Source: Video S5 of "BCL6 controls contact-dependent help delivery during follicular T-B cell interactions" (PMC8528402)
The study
The authors use intravital two-photon imaging in mouse lymph nodes to ask what the transcription repressor BCL6 does in helper T cells inside the B cell follicle.

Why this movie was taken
It is the control (Bcl6+/+) half of a calcium-imaging comparison. OT-II T cells carrying the FRET calcium reporter YC-Nano-50CD and dsRed-expressing MD4 B cells were filmed in a follicle of the draining lymph node 96 h after HEL-OVA immunization. Left panel: fluorescence, B cells red, T cells blue to cyan (reporter CFP); magenta specks are not explained. Right panel: pseudo-colour FRET ratio of the T cells, reporting intracellular calcium. A white circle marks a T cell of interest. The printed clock runs 00:00 to 24:11, apparently min:s, about 31 s per frame. Scale bar 20 µm.

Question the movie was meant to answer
How does the T cell calcium signal behave over time, with and without contact with B cells?

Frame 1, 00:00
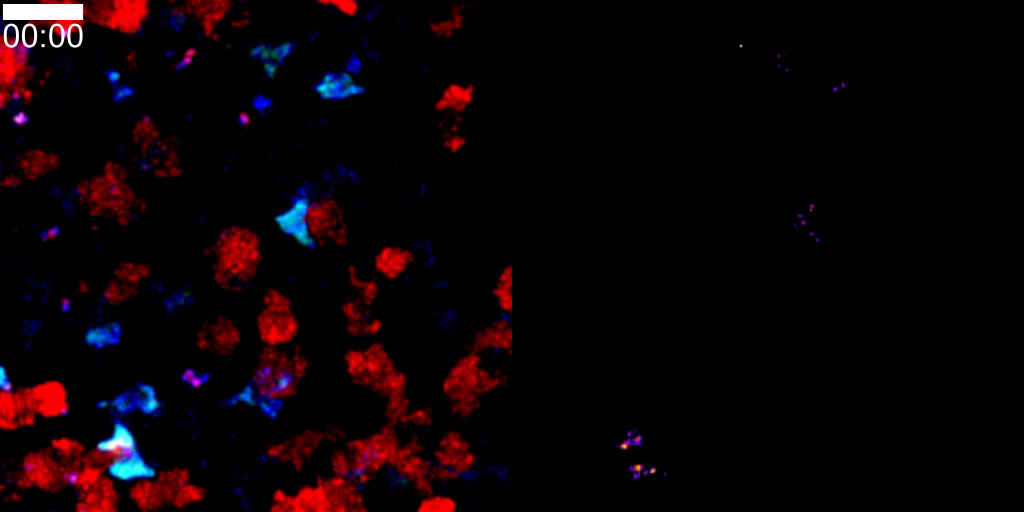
OT-II helper T cells are sharing the follicle with MD4 B cells, whose receptors bind HEL. The B cells can internalise HEL-OVA and display OVA peptide on MHC class II, the ligand OT-II cells recognise. In T cells generally, receptor engagement activates PLCγ1; IP3 empties the ER calcium store, and STIM-Orai channels let calcium in, feeding NFAT-dependent programmes for B cell help. At 96 h these are probably activated cells before or around early germinal centre formation. YC-Nano-50CD has high calcium affinity, so it can report modest rises. The experiment asks whether calcium rises only during B cell contact or also between contacts, with BCL6 presumably intact in this control.

Now, a minority of T cells move among abundant dsRed B cells, judging by their drawn-out, angular shapes, which suggest crawling. One T cell near the centre lies flat against a B cell, yet its FRET ratio is only faint and punctate, so apposition need not mean strong signalling at this instant. The highest ratio is in a large T cell overlapping B cells low in the field; it is also the brightest reporter cell, so detection may favour it. Other T cells give little or no ratio signal, consistent with low calcium or too little reporter light. A single frame cannot distinguish lasting contacts from passing ones.

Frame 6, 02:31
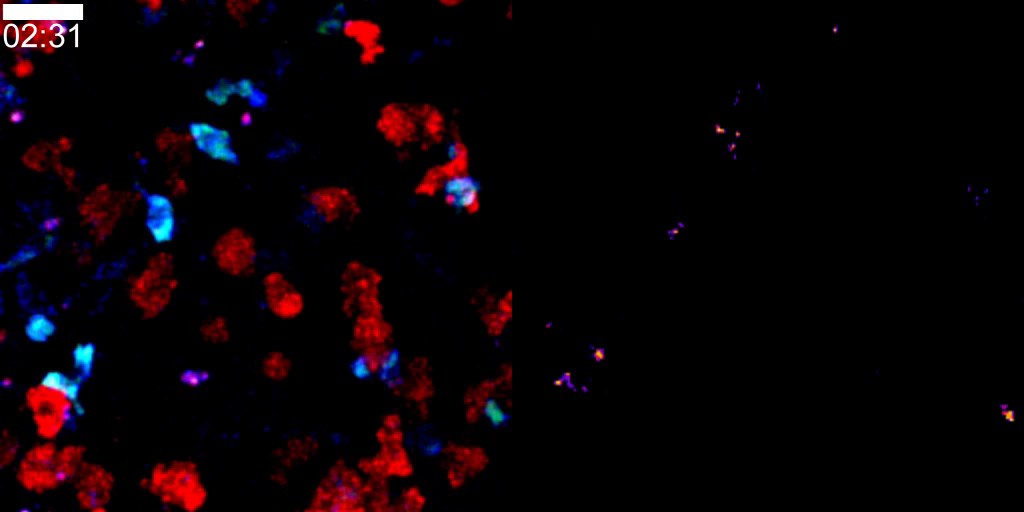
The helper T cells are scanning the follicle through brief B cell encounters. The T cell that lay against the central B cell had left by the next time point, then crawled steadily away, covering roughly 30 µm at about 11 µm/min. That contact was therefore a short one, which fits its faint ratio. A second T cell crawled past a B cell, trailing a long rear process, probably a uropod.

At the lower left, the T cell already on B cells and a neighbour converged on a bright B cell; T cell bodies pressed around it from about 01:00 to 02:31, probably held by integrin or SLAM-family adhesion (SLAM-SAP signals sustain T-B adhesion in other work, PMC4880187). Puncta recur in this pair at every time point, the most persistent calcium activity so far, although they never fill a cell.

Calcium does not map simply onto contact. By 02:31 puncta also mark the two crawling cells, and a T cell against a B cell at the right edge flares, while another newly overlapping a B cell higher on the right shows little. Residual signalling or unlabelled antigen-presenting cells could explain this. So could cell-intrinsic Orai1 activity, since T cells crawling in lymph nodes show small transients without specific antigen (PMC5747518).

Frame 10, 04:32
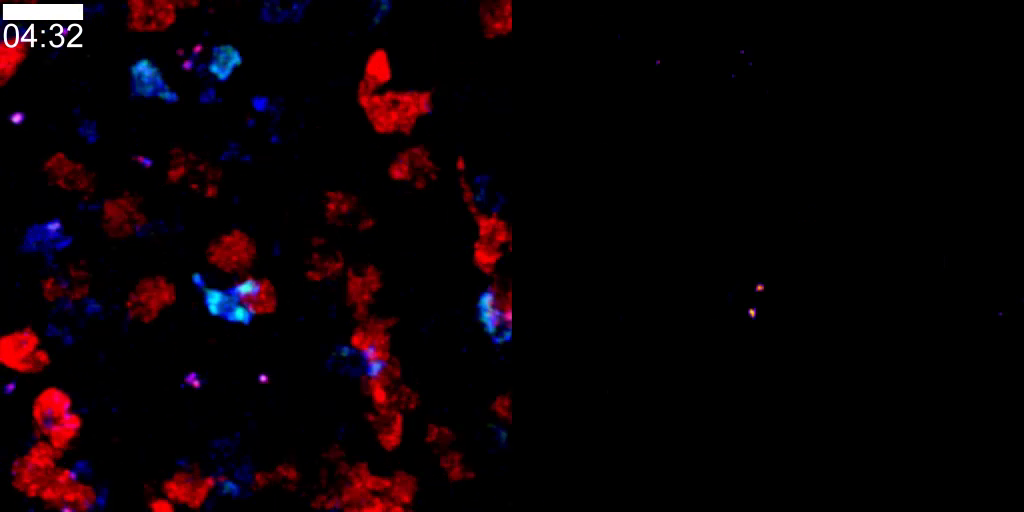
The helper T cells are sampling B cells in sequence. The T cell previously crawling past a central B cell narrowed at the waist as it wove between neighbours, touched one B cell by 03:32, then trailed a tail and left. By 04:32 it had spread two arms onto the next B cell. It travelled roughly 25 µm in two minutes, so the first touch was no lasting stop. Two ratio puncta now lie in those arms, stronger than the flecks seen en route. This fits local calcium entry at a new antigen-recognition contact, although one frame cannot show a sustained rise.

Contact is not the whole story: an upper T cell with no labelled B cell against it carried puncta from 03:01 to 04:02, then faded. Persisting store-operated entry, an unlabelled presenting cell or a cell-intrinsic transient could explain this.

The lower-left T cells had let go of their bright B cell by 03:01, so that engagement lasted only about a minute and a half, and the T cell that left last kept only small puncta.

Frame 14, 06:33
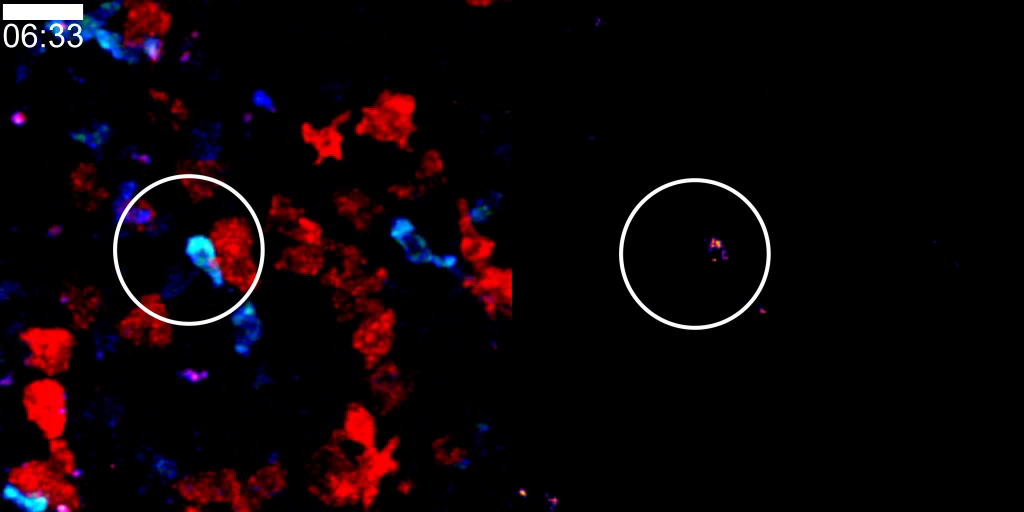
The circled helper T cell has slowed into a longer, mobile engagement with a touching pair of B cells. It cupped the lower B cell, then slid onto the flanks of both, shifting only about 13 µm in two minutes. By 06:33 it has rounded its front outward, its side and narrow tail still against them, perhaps beginning to detach. Cytoskeletal remodelling with adhesion probably allows this sliding contact.

Calcium does not track the tightness of that contact. The puncta I linked to local entry at a new contact had faded by 05:02, and the ratio stayed faint while the T cell lay flattened on the B cells. It reappears at 06:33, mostly in the rounded body, suggesting intermittent signalling, though this is again one time point.

At the right, a T cell moving away from B cells, perhaps still tethered by its tail, flared at 06:03 and was dark 30 s later. Residual store-operated entry or an unlabelled presenting cell could explain that.

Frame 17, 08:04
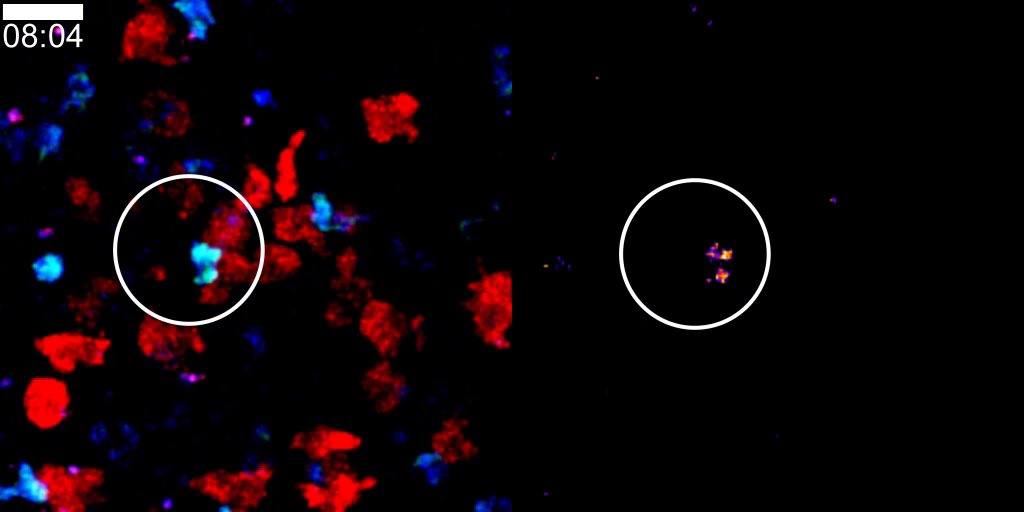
The circled helper T cell has nearly stopped on the B cell pair, and its calcium signal has strengthened. It did not detach, as I suggested at 06:33. By 07:03 it had spread back onto the lower B cell, then it became compact and stayed against both, shifting only about 3 µm over the interval.

Its ratio was almost lost at 07:03, then rose across much of the cell body at 07:34 and held, in both lobes, at 08:04. This is its first clear rise across consecutive time points, about three minutes into the engagement. Repeated receptor triggering probably drained the ER store enough to keep STIM-Orai entry going; in other T cells, raised calcium helps enforce stopping. Here slowing came first, so adhesion may have allowed signalling to build up.

A T cell to the right, probably the one that flared at 06:03, crawled at about 14 µm/min and now touches B cells with barely a fleck of signal. At the far left, a bright T cell away from labelled B cells shows only specks, so reporter brightness alone is an unlikely explanation.

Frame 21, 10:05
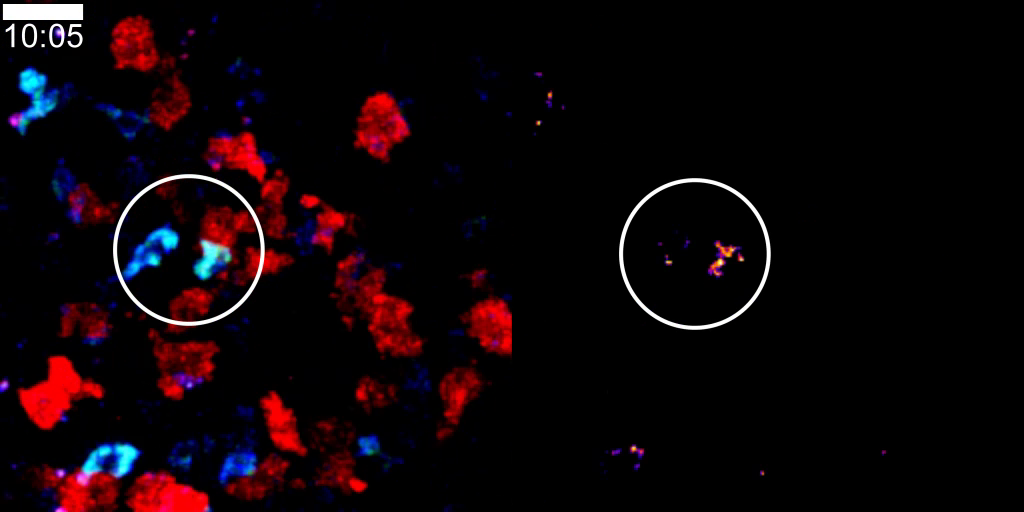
The circled helper T cell is now holding a sustained calcium elevation while anchored on B cells. The rise that began at 07:34 stays strong at every time point to 10:05, about two and a half minutes, and the T cell shifts only about 2 µm while reshaping. Its lower B cell rounds away and by 10:05 is separated by a narrow gap, yet the signal persists with the T cell against the upper B cell. That remaining contact may suffice to keep receptor signalling and STIM-Orai entry going, though slow calcium decay could also bridge the loss.

Two other T cells make useful contrasts. The bright far-left T cell narrowed, trailed a tail and crawled about 26 µm to near the circled cell, showing only specks without a labelled B cell, so motility and low calcium coincide here. At the lower left, probably one and the same T cell has stayed on B cells since 06:33, about three and a half minutes, yet it carried only small, flickering puncta and almost none at 08:04 and 08:34. Long contact therefore does not by itself bring strong signalling.

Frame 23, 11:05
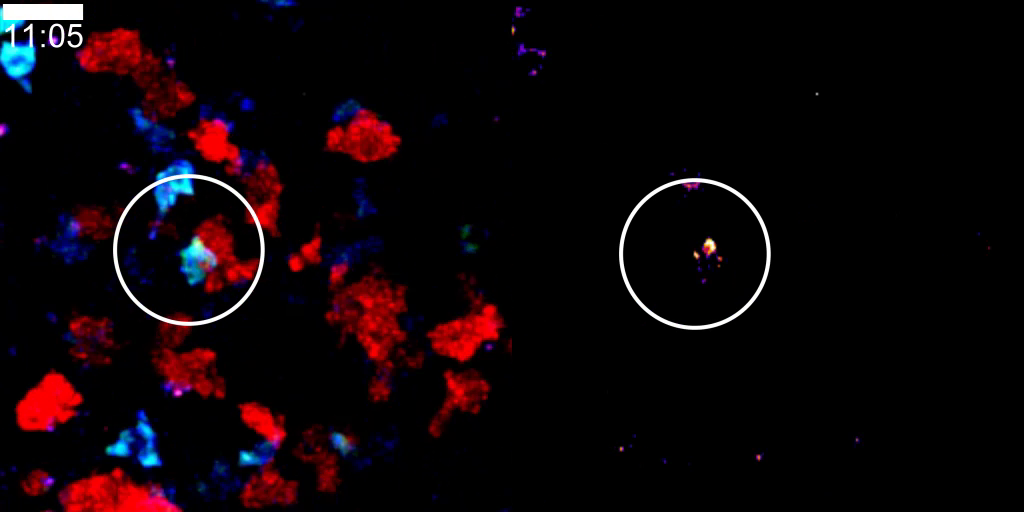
The circled helper T cell is still anchored, but its calcium signal is narrowing from much of the body to the B cell side. It shifts only about 4 µm. By 10:35 a neighbouring B cell abuts it beside the upper one, and the strongest ratio lies at a tip reaching towards both; by 11:05 it is a compact spot where the T cell overlaps the upper B cell, with only flecks elsewhere. Continued entry near the synapse while the rest of the cell clears calcium would fit, although dsRed bleed-through could exaggerate signal at the overlap.

The neighbouring T cell, lacking an evident B cell contact, passed by at about 17 µm/min, elongating, then broadening in front with a thin trailing tail. It shows only weak flecks. At lower left, the T cell I described on B cells has pulled away and nearly lost its puncta, consistent with contact-dependent signalling, though these were small throughout.

The opposite case is a T cell crawling out at the far upper left: it carries puncta at 10:05, 10:35 and 11:05 with no labelled B cell within about 10 µm. An unlabelled partner or antigen-independent Orai1 activity, known in lymph node T cells (PMC5747518), could explain it.

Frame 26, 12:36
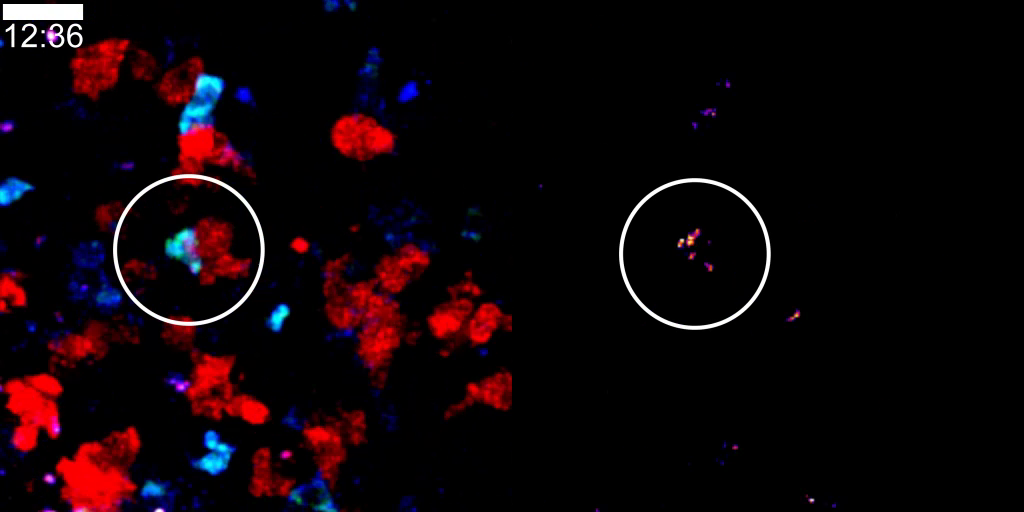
The circled helper T cell keeps its calcium raised while remoulding itself against the B cell pair. It flattens into a crescent along the upper B cell by 11:35, cups the B cells at 12:06, then bulges outward at 12:36 with a lower extension still touching them, its centre shifting only about 5 µm. This fits an adhesive contact that the cytoskeleton keeps reshaping.

The compact spot that I read as calcium narrowing to the synapse did not last: by 11:35 the ratio was patchy along the cell, and by 12:36 puncta span the body and the extension. Fluctuating signalling with continued store-operated entry is likelier than stable confinement.

The T cell that passed by earlier now meets a B cell above the circle. A punctum marks the B cell side at 11:35, but only weak flecks remain as it stretches out with one end against that B cell. A small T cell newly in view carries a brighter streak at 12:36 without a labelled B cell, so contact and calcium remain loosely coupled.

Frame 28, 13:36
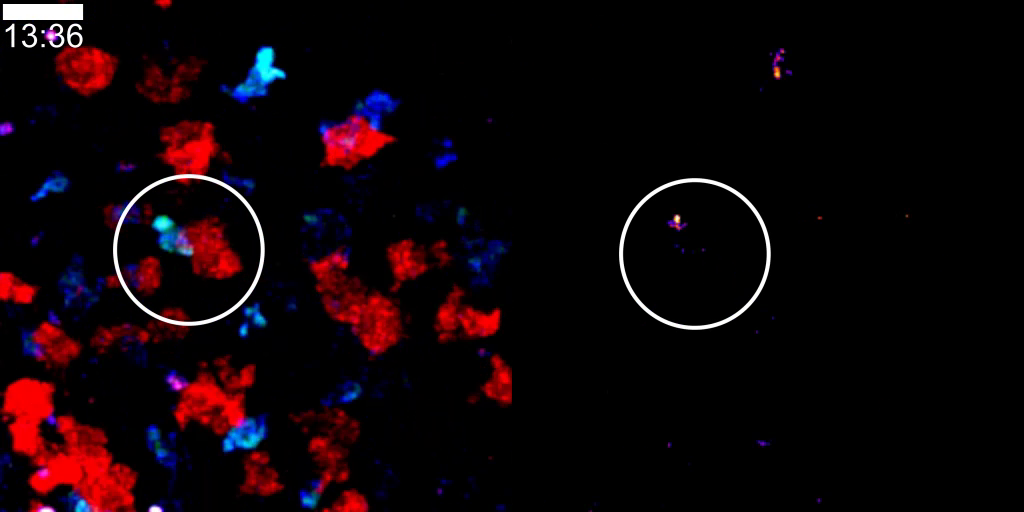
The circled helper T cell stays attached to the B cell pair but has become polarised. It is squared off at 13:06 with a thin process pointing away from the B cells, then by 13:36 is drawn out into a narrower body ending in a rounded knob, while its rear still touches them. Its centre moves only about 5 µm. It may be starting to detach or probing the dim B cell beside the knob.

Calcium is redistributing too: puncta span the body at 13:06, but by 13:36 the strong ratio sits in the knob, with specks at the contact. That further weakens my synapse-confinement reading; general decline, with a remnant in the protrusion, is also possible.

The upper T cell left its B cell at about 16 µm/min and brightened only afterwards, suggesting delayed signalling or an unlabelled presenting cell. Below, another T cell pressed onto a B cell and flashed at 13:06, most strongly at its far end, then nearly lost signal despite continuing contact.

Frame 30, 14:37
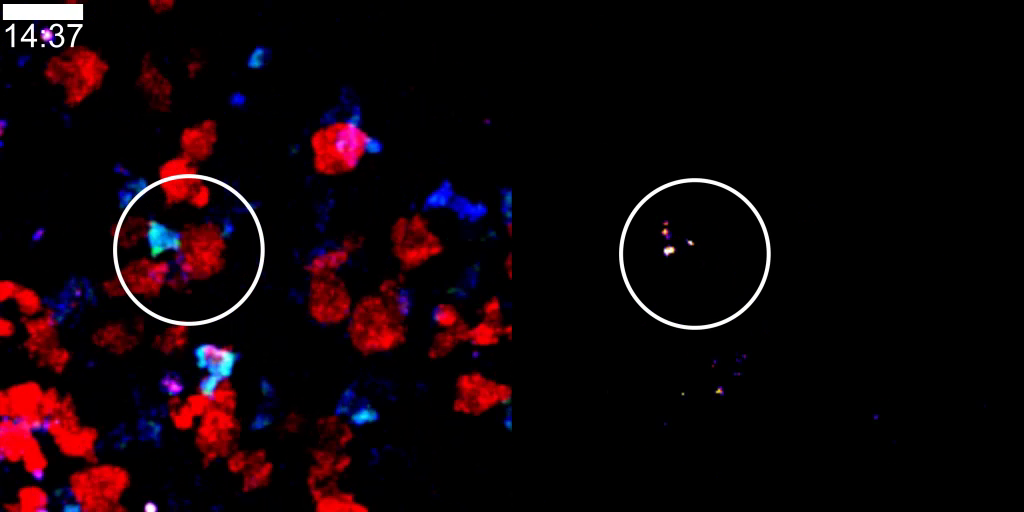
The circled helper T cell is re-engaging rather than leaving, so the possible detachment I raised at 13:36 did not happen. By 14:07 it has drawn in its knob and broadened against the upper B cell. By 14:37 it is wedge-shaped, tapering onto that B cell and abutting the dim one behind it, with only about 2 µm net shift. Calcium puncta spread over the body at 14:07, which weakens the general-decline reading. They then break into a few spots, strongest at a corner away from the upper B cell and one near the contact. Fluctuating store-operated entry during continued adhesion fits best.

The upper T cell's flash nearly vanished within 30 s while the cell was still well in view, so it was a brief transient.

Below the circle, another T cell crawled at about 15 µm/min and extended a lobe onto a B cell. Small puncta lie near its leading end, perhaps an early recognition response, but dsRed overlap calls for caution.

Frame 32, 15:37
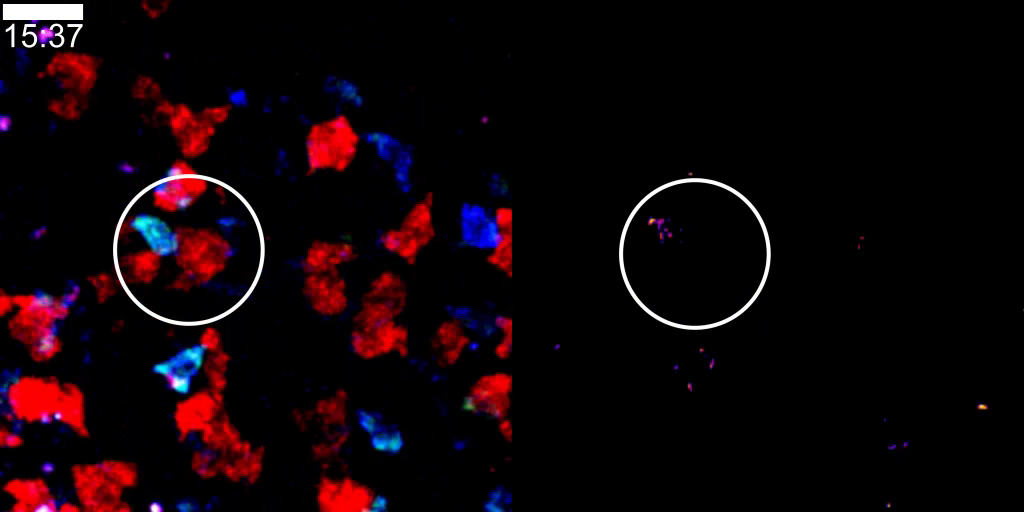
The circled helper T cell dips almost to calcium baseline without letting go of its B cells, and the signal is already returning. At 15:07 it appears as two lobes, one against the upper B cell and one reaching away; the outer lobe could be a neighbouring T cell, but the two lobes together match the cell's usual size. Only specks of ratio remain, while the reporter stays bright. This is the deepest drop since the rise at 07:34, ending about seven minutes in which every time point showed clear signal. By 15:37 the T cell is a single elongated body, one end still on the B cell, with moderate puncta back, mostly at the far end. The lull thus spans one time point. Calcium clearance by pumps during a pause in receptor triggering would fit, as would partial loss of the synapse during remodelling. A brighter B cell from above has meanwhile moved down close to the T cell.

The T cell below withdrew the lobe I suggested might be starting a response; its puncta stayed weak, so no clear response followed, though one corner now touches a thin B cell extension. At the right, another T cell crawled about 9 µm and rounded up beside a B cell with no ratio signal, again showing contact without detectable calcium.

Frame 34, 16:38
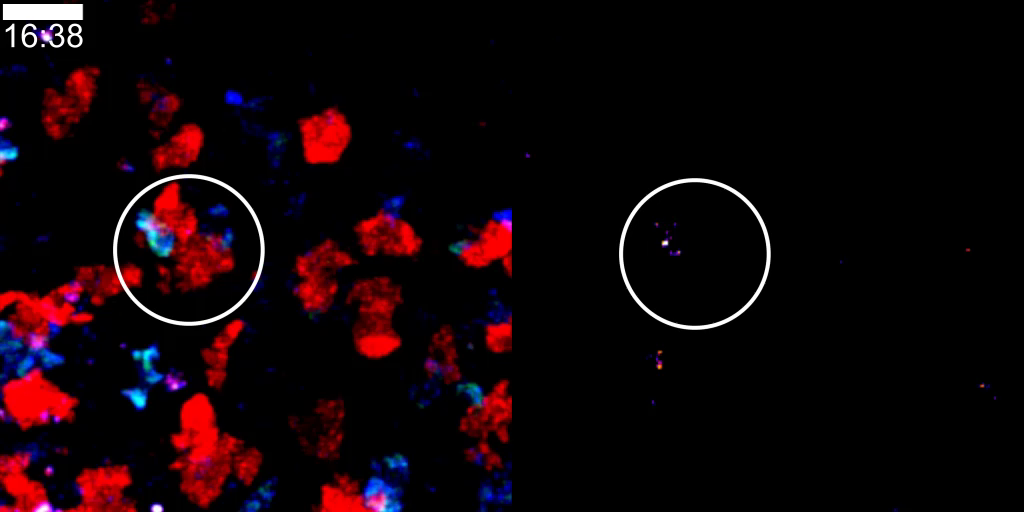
The circled helper T cell has recovered from its calcium lull as a new B cell presses onto it, so that drop was a pause in signalling, not the end of the engagement. The newcomer is not one of the original pair: it is a brighter B cell from above the circle, which reaches down and abuts the compact T cell at 16:08, when the ratio rises again along the T cell body. By 16:38 the T cell has stretched along the newcomer's flank, most of its contact now being with that cell, and the signal has shrunk to one strong spot with scattered specks. Its centre has hardly moved. Peptide-MHC on the fresh partner could renew receptor triggering and reopen calcium entry briefly, but puncta were already returning at 15:37, before the two visibly touched, and the coincidence rests on one event.

The T cell below pulled off the thin B cell extension and crawled about 10 µm, drawn into narrow-waisted lobes. It was nearly dark at 16:08, then showed bright puncta in its upper lobe at 16:38, clear of labelled B cells, suggesting contact-independent signalling or an unlabelled partner. Meanwhile, T cells have appeared against the lower-left B cells without detectable calcium.

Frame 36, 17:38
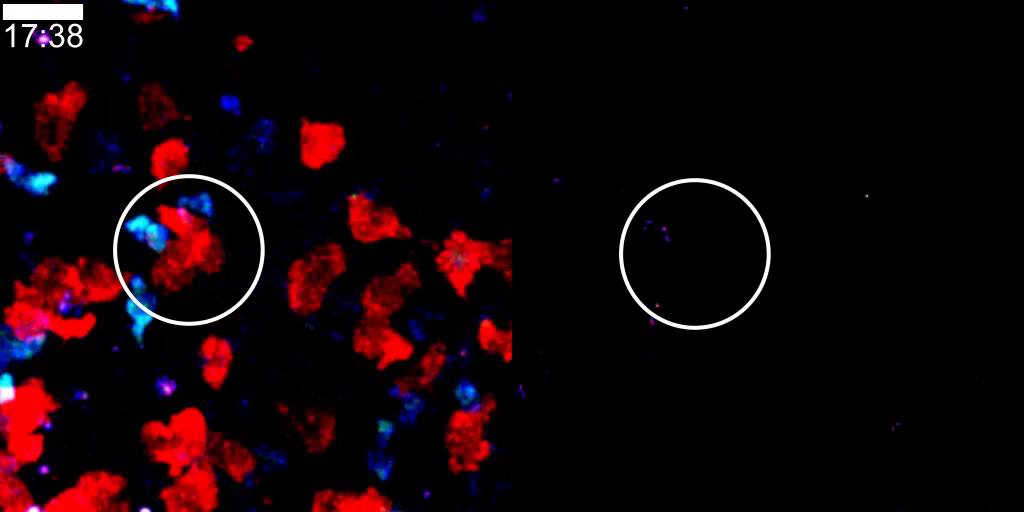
The circled helper T cell is losing calcium again while still anchored, so the recovery at 16:08 was a brief pulse followed by a steady fade. At 17:08 it is a crescent against the bright newcomer B cell, which is merging into one cluster with the original pair; the strongest remaining spot lies in the T cell's outward-curved tip. By 17:38 it is two-lobed, its inner lobe still on the B cell cluster, and only weak specks remain. Its centre moves about 2 µm. Intermittent receptor triggering, with pumps clearing calcium between bouts, fits this uncoupling of adhesion from signalling, and the new partner evidently did not renew the earlier sustained rise.

The T cell below lost most of its bright puncta by 17:08, making that signal another short transient without a labelled B cell. It then sped up, covering about 17 µm over the minute, and now trails a uropod-like tail as its front nears the B cells at the circle's edge, with only flecks of signal. A dimmer T cell has spread onto the other side of the B cell cluster without detectable calcium, although its weak reporter could hide a rise. One B cell group may thus be engaged by two T cells at once.

